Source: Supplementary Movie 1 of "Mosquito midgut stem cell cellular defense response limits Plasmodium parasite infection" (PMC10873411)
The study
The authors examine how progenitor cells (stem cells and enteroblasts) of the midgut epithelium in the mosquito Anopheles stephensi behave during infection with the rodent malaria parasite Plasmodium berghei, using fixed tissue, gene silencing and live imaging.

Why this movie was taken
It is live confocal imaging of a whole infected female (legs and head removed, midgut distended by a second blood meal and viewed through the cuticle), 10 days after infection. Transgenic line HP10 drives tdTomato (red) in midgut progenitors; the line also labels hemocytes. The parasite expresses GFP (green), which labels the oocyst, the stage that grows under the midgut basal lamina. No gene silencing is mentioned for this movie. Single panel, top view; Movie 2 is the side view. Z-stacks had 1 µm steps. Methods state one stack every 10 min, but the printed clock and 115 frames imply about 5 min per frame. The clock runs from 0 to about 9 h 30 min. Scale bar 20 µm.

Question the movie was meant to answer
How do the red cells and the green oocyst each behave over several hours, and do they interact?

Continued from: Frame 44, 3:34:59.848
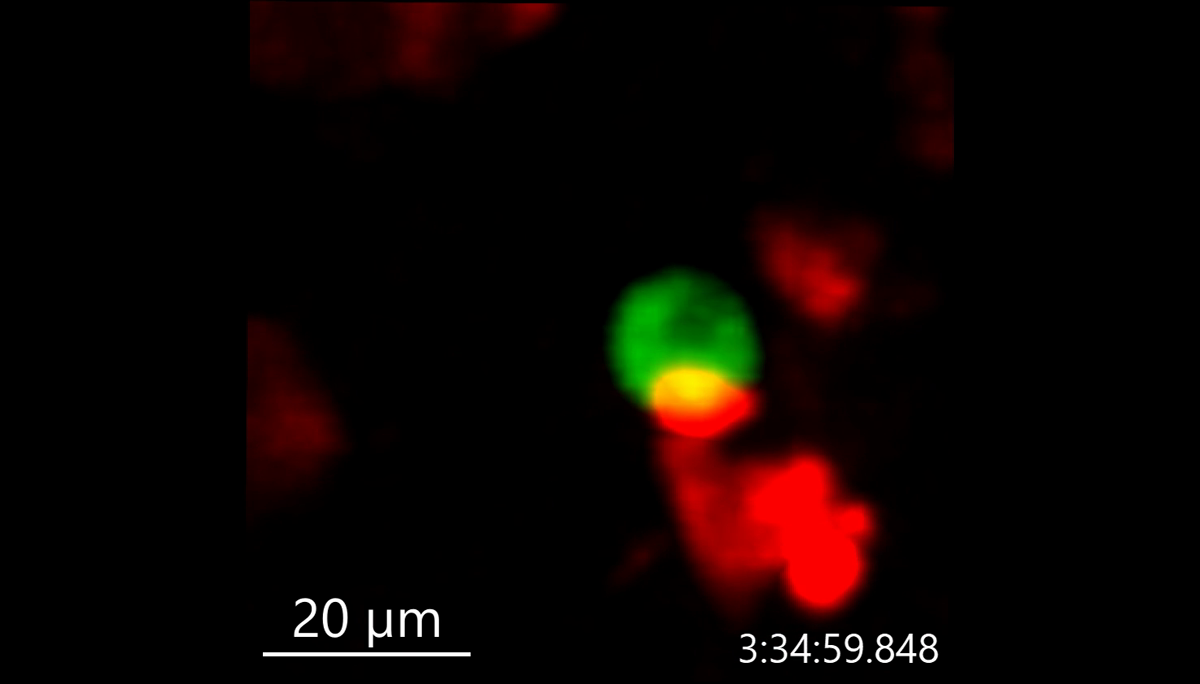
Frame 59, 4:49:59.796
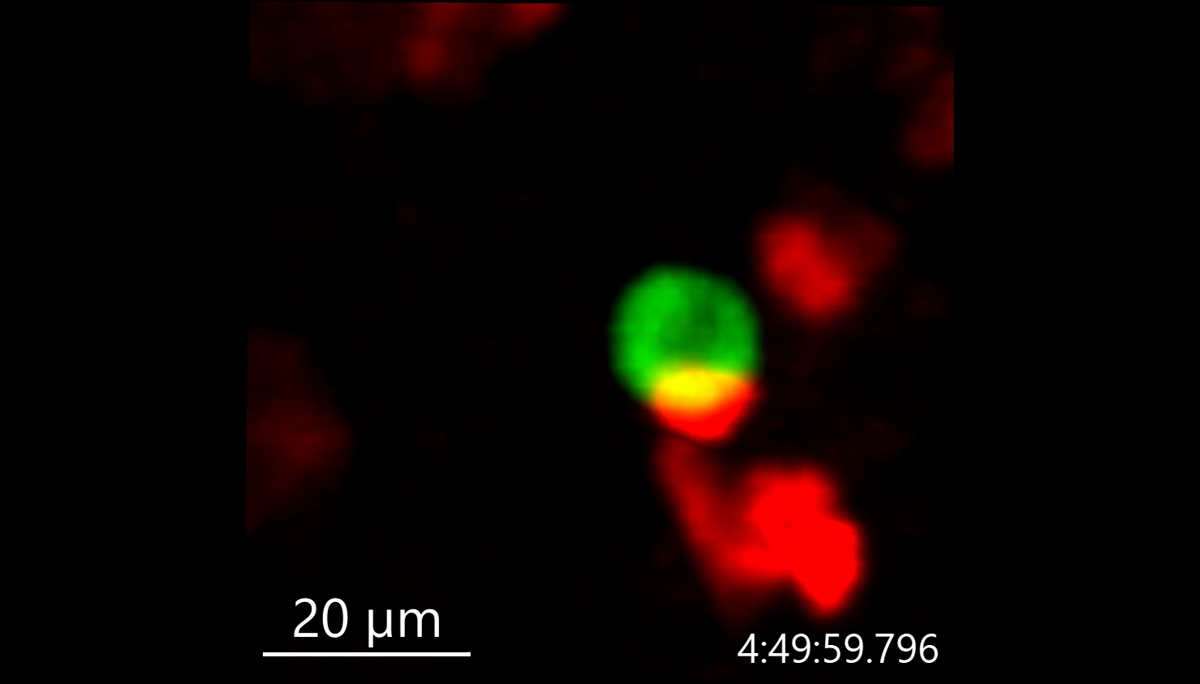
The compact tdTomato cell now holds its place on the oocyst, remodelling its edges rather than crawling. It stretches from about 10 to 12 µm along the parasite's curve, extending a pointed end toward the dim cell until around 4:35, then draws that end back within 15 minutes while its free side becomes a blunt wedge. Overlap stays above half the cell. Sustained adhesion with small actin-driven protrusions would explain this. The side view shows it as a flattened cap abutting the oocyst's upper face, which supports contact without proving it.

The neighbouring cluster changes more. A small knob on the far compact cell shrinks from about 4:25 and is gone by 4:50, probably a retracted protrusion or bleb, and the far cell and bright lobe merge into one compact outline. The dim part of the broad profile resolves into a slender arm that joins the cluster at its base and ends close to the compact cell. This suggests a cell process, although a depth change could also reveal it.

The oocyst keeps its size and outline, and its GFP brightens further as it rises a few micrometres more toward the imaged surface. That argues against parasite decline.

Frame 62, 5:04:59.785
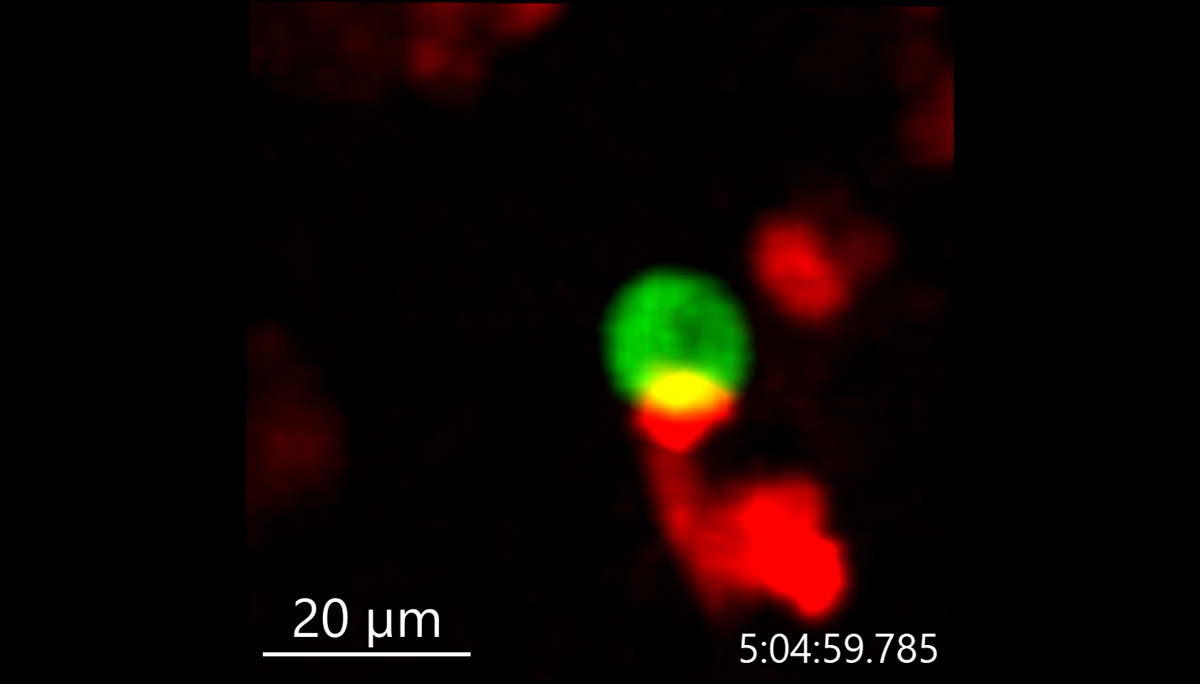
The compact tdTomato cell creeps a little further round the oocyst, away from the dim cell, and now points toward the arm of the neighbouring cluster. The oocyst and dim cell drift just under 1 µm, but the compact cell and the cluster both move nearly 2 µm the same way, leaving roughly 1 µm of slip along the parasite. Because the cluster travels as far as the compact cell, the slip may be shared tissue shear rather than crawling. The shape change is better evidence of activity: the cell's free side tapers steadily, and the tip swings about 2 µm relative to the oocyst until it lies over the end of the arm, closing the thin dark gap between them. Actin-driven protrusion while the rest of the cell stays anchored is probable. The two cells may be touching, but overlap at different depths would look the same.

At the arm's base, the bright link to the cluster dims into a more diffuse sheet, so the process may be thinning or moving in depth. The oocyst keeps its size and GFP, and overlap stays above half the cell, so prolonged association has caused no visible damage.

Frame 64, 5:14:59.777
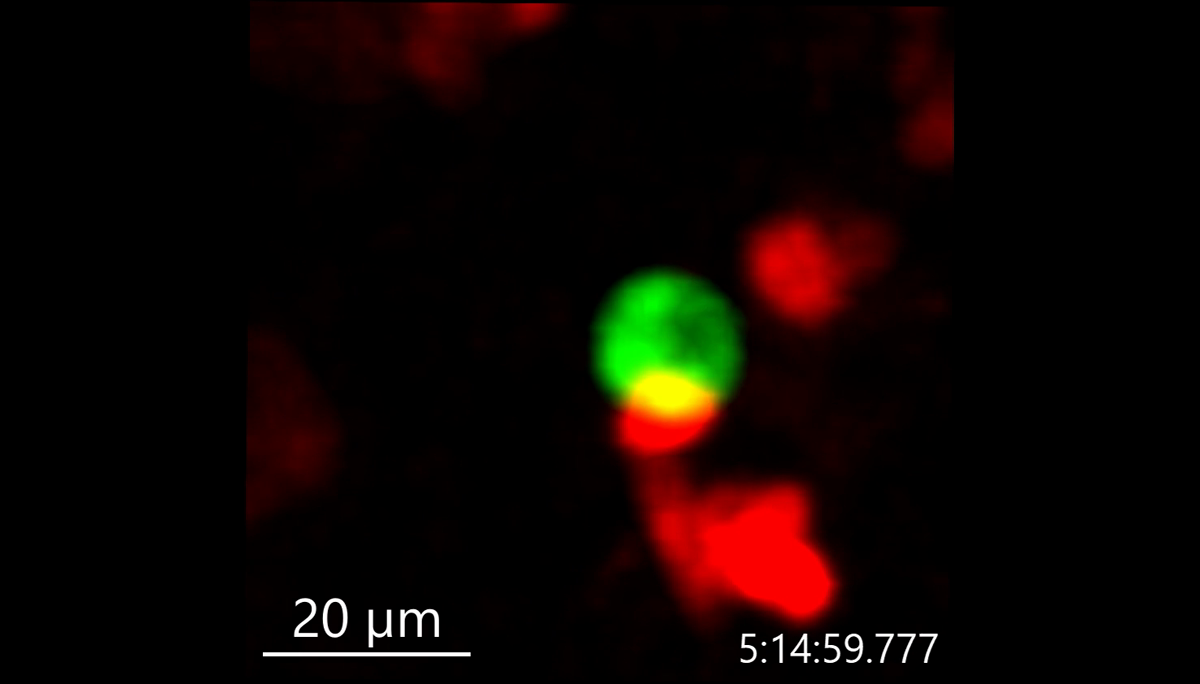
The compact tdTomato cell keeps shifting round the oocyst, away from the dim cell, but pulls in its pointed free side. The oocyst moves about 1 µm and the dim cell less, while the compact cell moves about 1.5 µm in that direction, so only about 0.5 µm is slip along the parasite. The cluster moves 1–1.5 µm too, so shared movement of the wall could account for that slip. The cell's taper becomes a smooth, rounded cap, blunt by the end of the interval and still over the end of the neighbouring arm. Rear or side retraction with continued anchorage is probable. The apparent link persists without showing whether the cells touch.

In the cluster, the bright tdTomato mass extends steadily about 2 µm toward the arm's base, beyond its overall drift, refilling the sheet that had dimmed. This weakens the earlier idea that the process was thinning; cytoplasm may be shifting into it, or the cell is tilting into view.

The oocyst keeps its size and outline. Its GFP becomes uneven again, dimmer toward the dim cell, probably through slight rotation or a depth change rather than damage.

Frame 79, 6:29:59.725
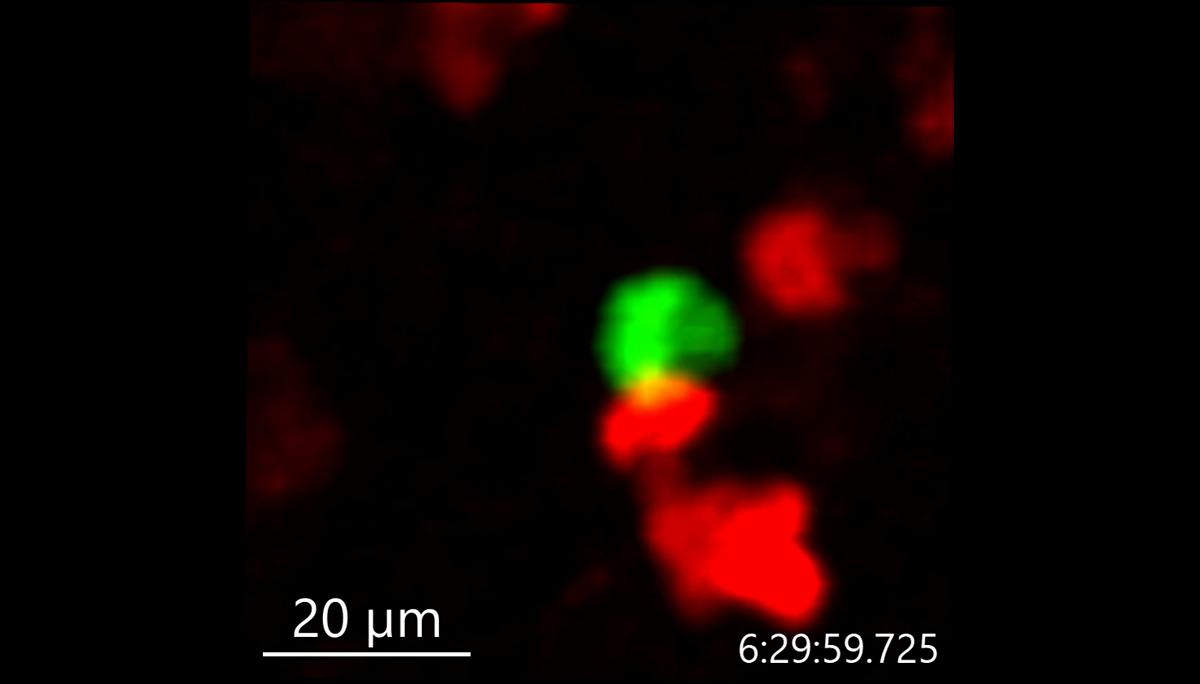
The oocyst abruptly loses GFP where the compact tdTomato cell overlaps it, the first change here that looks like parasite damage. Until 6:15 it is round and about 15 µm across, and at 6:15 its GFP even brightens by nearly a tenth. By the next frame, 6:20, about a fifth of the total has gone, and the signal over the side next to the compact cell has nearly halved, leaving a straight cut facing that cell and the side toward the dim cell. By 6:30 total GFP is down by more than a third and the flattened profile is about 13 µm across. Overlap falls from about half the cell to a small, weak patch because the GFP withdraws: the cell's inner edge barely moves.

The cell was already in place. By about 5:35 it had pushed a blunt lobe away from the dim cell, lengthening to about 11 µm, probably by actin-driven protrusion; it then stays still through the loss. Its dim link to the cluster persists, while the arm's base broadens.

So sudden and local a loss fits rupture of the wall or membrane beside the cell, with cytoplasm leaking out, better than slow uptake. A depth change is unlikely, since neither the tdTomato cells nor a second oocyst in the side view change at that moment. No tdTomato sheath or internalised GFP shows engulfment.

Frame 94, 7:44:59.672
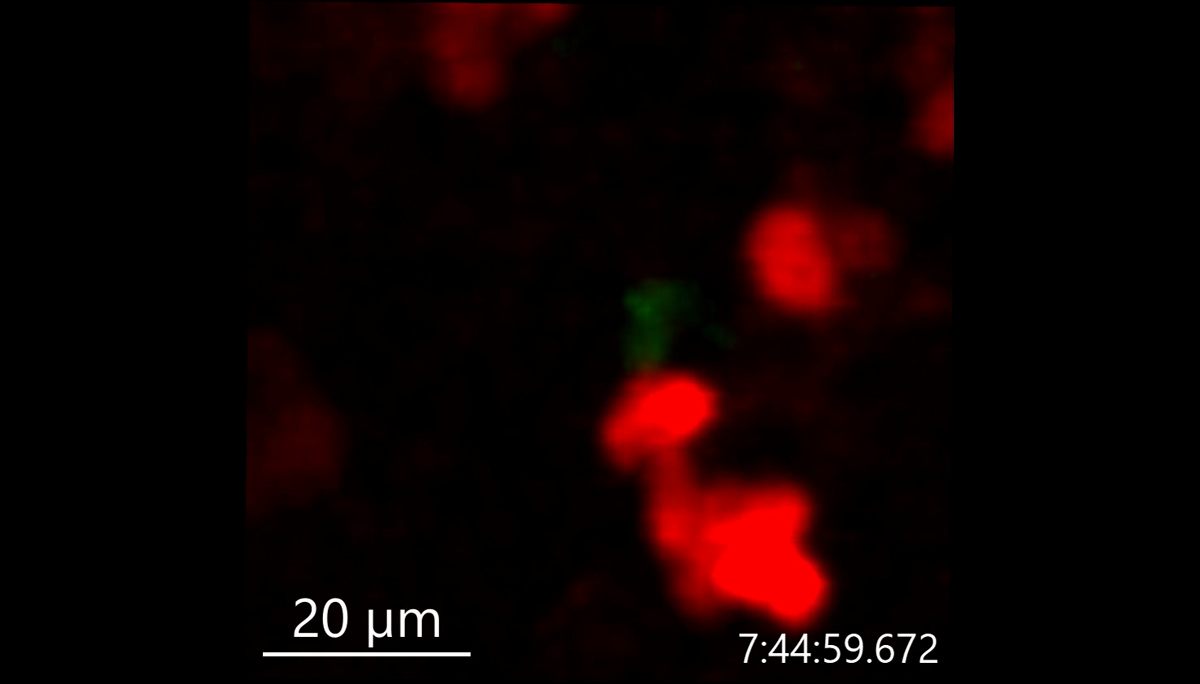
The oocyst is losing its remaining cytoplasmic GFP, and is probably dying. The signal falls steadily, to about half its 6:30 level by 6:55, a third by 7:10 and under a tenth by 7:45. All parts fade together at similar rates, but the side next to the compact cell empties first: the indentation there deepens, and by about 7:10 to 7:25 the profile divides into a main band and a small fragment toward the dim cell. At 7:45 a faint strip about 6 by 9 µm and a few traces remain. A parasite-wide fade with one leading edge fits leakage from a breached side, or GFP breakdown or quenching in a failing cell; removal from the contacted face cannot be excluded. The tdTomato cells hold their positions and signal, and a second oocyst in the side view loses only about 5% of its GFP, so depth change and bleaching explain little.

The compact tdTomato cell barely moves and shows no internalised GFP or sheath round the parasite; their overlap vanishes because the GFP does. Its lobe away from the dim cell fades slightly, while its link to the cluster persists. The long association makes a role in killing plausible, but timing alone does not prove it.

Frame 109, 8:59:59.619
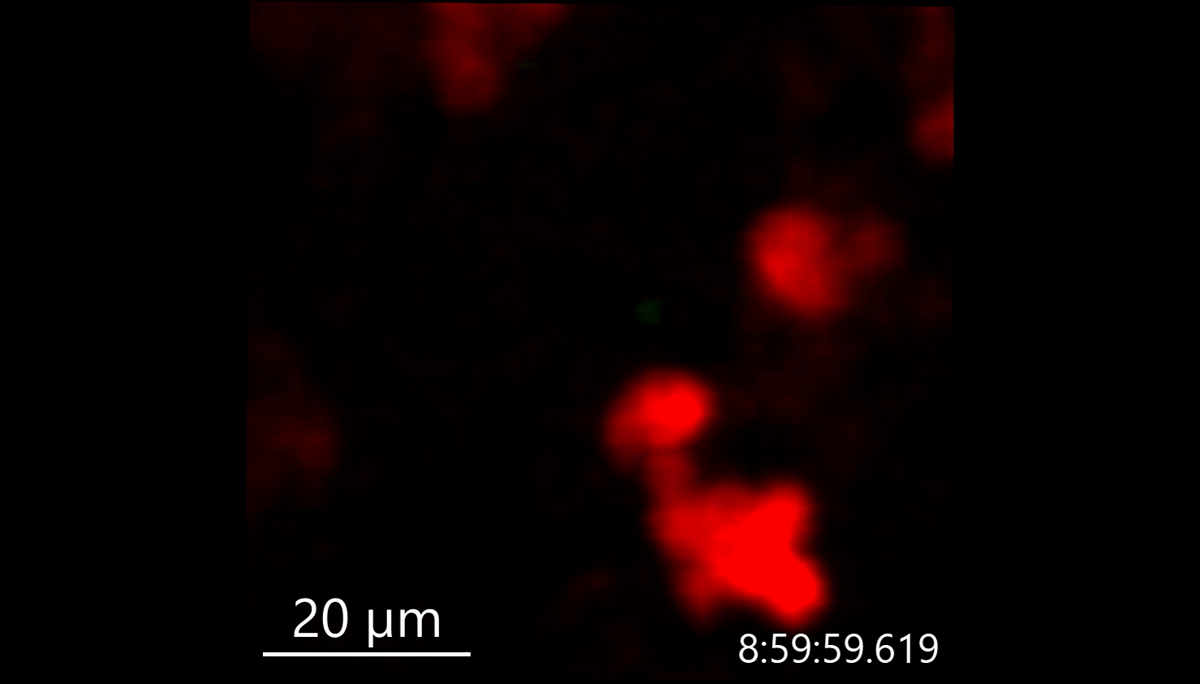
The oocyst loses almost all its remaining GFP, so it is probably dead or has emptied its cytoplasm. The residue thins from a 6 by 9 µm strip into two small foci by about 8:25, which linger until about 8:45. By 8:50 it is barely detectable, and at 9:00 only a faint spot about 2–3 µm wide remains. Patchy loss fits leftover pockets of cytoplasm leaking or being degraded. Depth change is unlikely with the tdTomato cells so stationary, and bleaching alone cannot easily explain a parasite that brightened earlier under repeated imaging. Its unlabelled wall could still be present. In the side view, a second, larger oocyst that had kept its GFP also loses one flank abruptly at about 8:10, so sudden one-sided loss is not unique to this parasite.

The compact tdTomato cell neither follows the debris nor closes over the emptied site; the last spot lies several micrometres from its edge. No uptake is visible, though acidic phagosomes can quench GFP. The cell narrows slightly and its outer lobe dims, while its link to the cluster persists. Modest dimming in the separate cell beside the oocyst site suggests that bleaching contributes to this.

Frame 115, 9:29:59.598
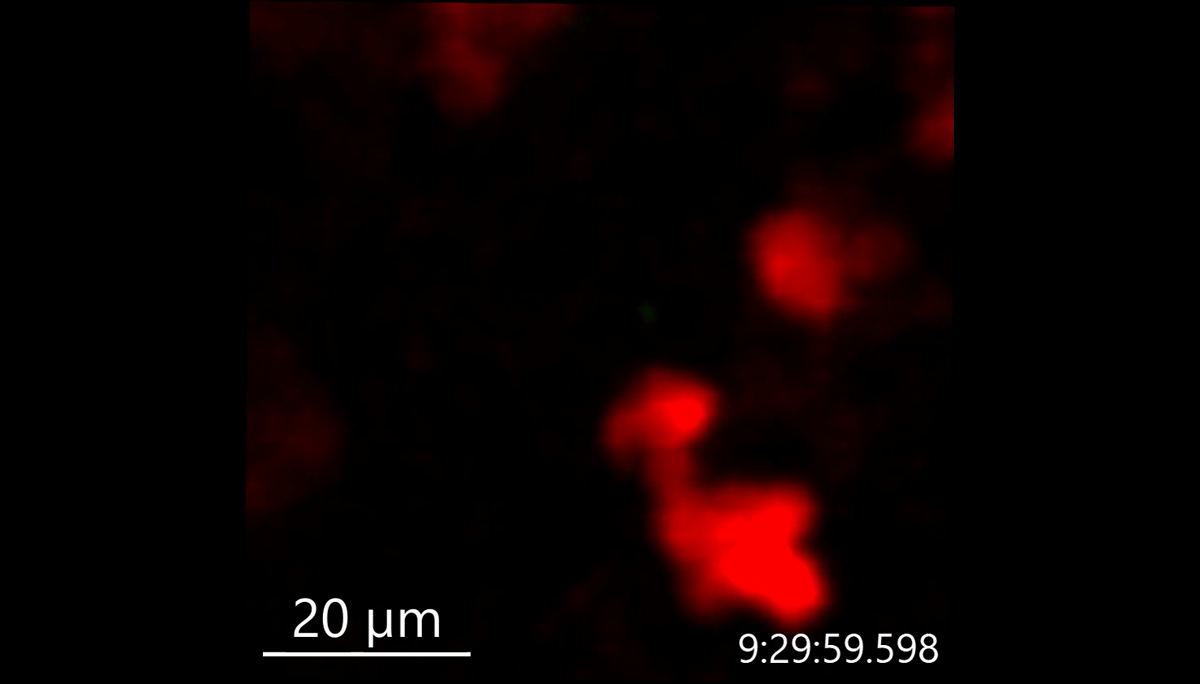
The oocyst has essentially finished losing its GFP, and its surroundings have settled. The remaining speck, 1–2 µm wide, brightens briefly at about 9:05 and then flickers near the detection limit without moving. It is probably a last pocket of parasite material; nothing suggests recovery.

The compact tdTomato cell stays put, its edge still about 5 µm from the speck, and no tdTomato cell moves into the emptied site, so late engulfment or scar-like filling is not seen. Its brightest part shrinks toward the side facing the dim cell, probably from slight thinning or cytoplasmic redistribution, plus bleaching, since the dim cell fades a little too. The notch between this cell and the cluster's arm fills in, so the two look continuous, but contact is still unproven.

Overall, hours of mobile association preceded parasite loss. That fits an attack by progenitors or hemocytes, but also cells gathering at an already failing oocyst.

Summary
In this midgut, a *Plasmodium* oocyst shares the basal space with small progenitors that renew the absorptive epithelium. Hemocytes, also tdTomato-labelled, patrol its outer face, so the marker alone cannot assign the tdTomato cells to either type. In the first 15 minutes, mainly wall movement carries parasite and cells along together. From about 0:15 the compact cell moves independently: it creeps round the oocyst, overlaps it by nearly two-thirds of its area at 0:50, extends a process by 1:20, advances again by 2:10 and rounds up by 2:45. It then spreads, and from 3:35 to 6:15 a little over half of it overlaps the parasite, while neighbouring tdTomato cells gather into a compact cluster with an arm reaching toward it. The oocyst stays round, about 15 µm across when bright, until 6:15; its earlier dimming and recovery follow its sinking and rising in depth. Between 6:15 and 6:20 it abruptly loses GFP on the side next to the compact cell. The rest then fades, falling to about a third of its 6:30 level by 7:10, and the profile breaks up. Only a speck remains at 9:30, so the oocyst has probably died, while the tdTomato cells persist.

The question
The movie answers this partly. The behaviours are clear: the compact tdTomato cell is motile, changes shape and stays associated with the oocyst for hours (0:30, 2:45, 5:15), while the oocyst, intact for six hours, loses nearly all its GFP (6:30 to 9:30). The side view of the same recording shows the cell capping the oocyst's face nearer the imaged surface with no visible gap, so contact is likely, though membranes are not resolved. Loss starts where the cell overlaps, which strengthens the case for interaction. A second oocyst in that side view keeps its GFP until about 8:05, so bleaching explains little; it then loses one flank too, which could mean a similar attack or a general decline of the infected gut. Neither shows that the cell caused the loss. No engulfment or GFP uptake is visible, and in *An. gambiae* a second feed alone can distend the gut, damage the basal lamina and expose immature *P. berghei* oocysts to complement (PMC8546690). The authors' caption calls the cells progenitors in direct contact; whether this one is a progenitor or a hemocyte cannot be decided here.

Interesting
First, GFP loss begins in one step of about five minutes at the side next to the compact cell, just after a brief brightening, and only then spreads to the whole parasite. This could mean local rupture followed by leakage rather than slow piecemeal phagocytosis. Moderately sure; test by imaging a membrane-impermeant DNA dye and a labelled capsule protein alongside GFP at shorter intervals, comparing oocysts with and without tdTomato neighbours.

Second, the compact cell repeatedly advances and withdraws before settling, then stays still from about 5:35, through the loss and after it, without following the debris. It may probe for a surface or damage cue, with adhesion outlasting it. The shape changes are fairly certain, the cue is a guess. Track many cells near healthy, damaged and absent oocysts, and inhibit actin assembly.

Third, the neighbouring cells compact into a cluster whose arm appears to join the compact cell from about 5:05 and persists to 9:30. It could be a signalling or adhesive contact, or overlap in depth. Low confidence; test with membrane markers, electron microscopy and laser cutting of the arm.

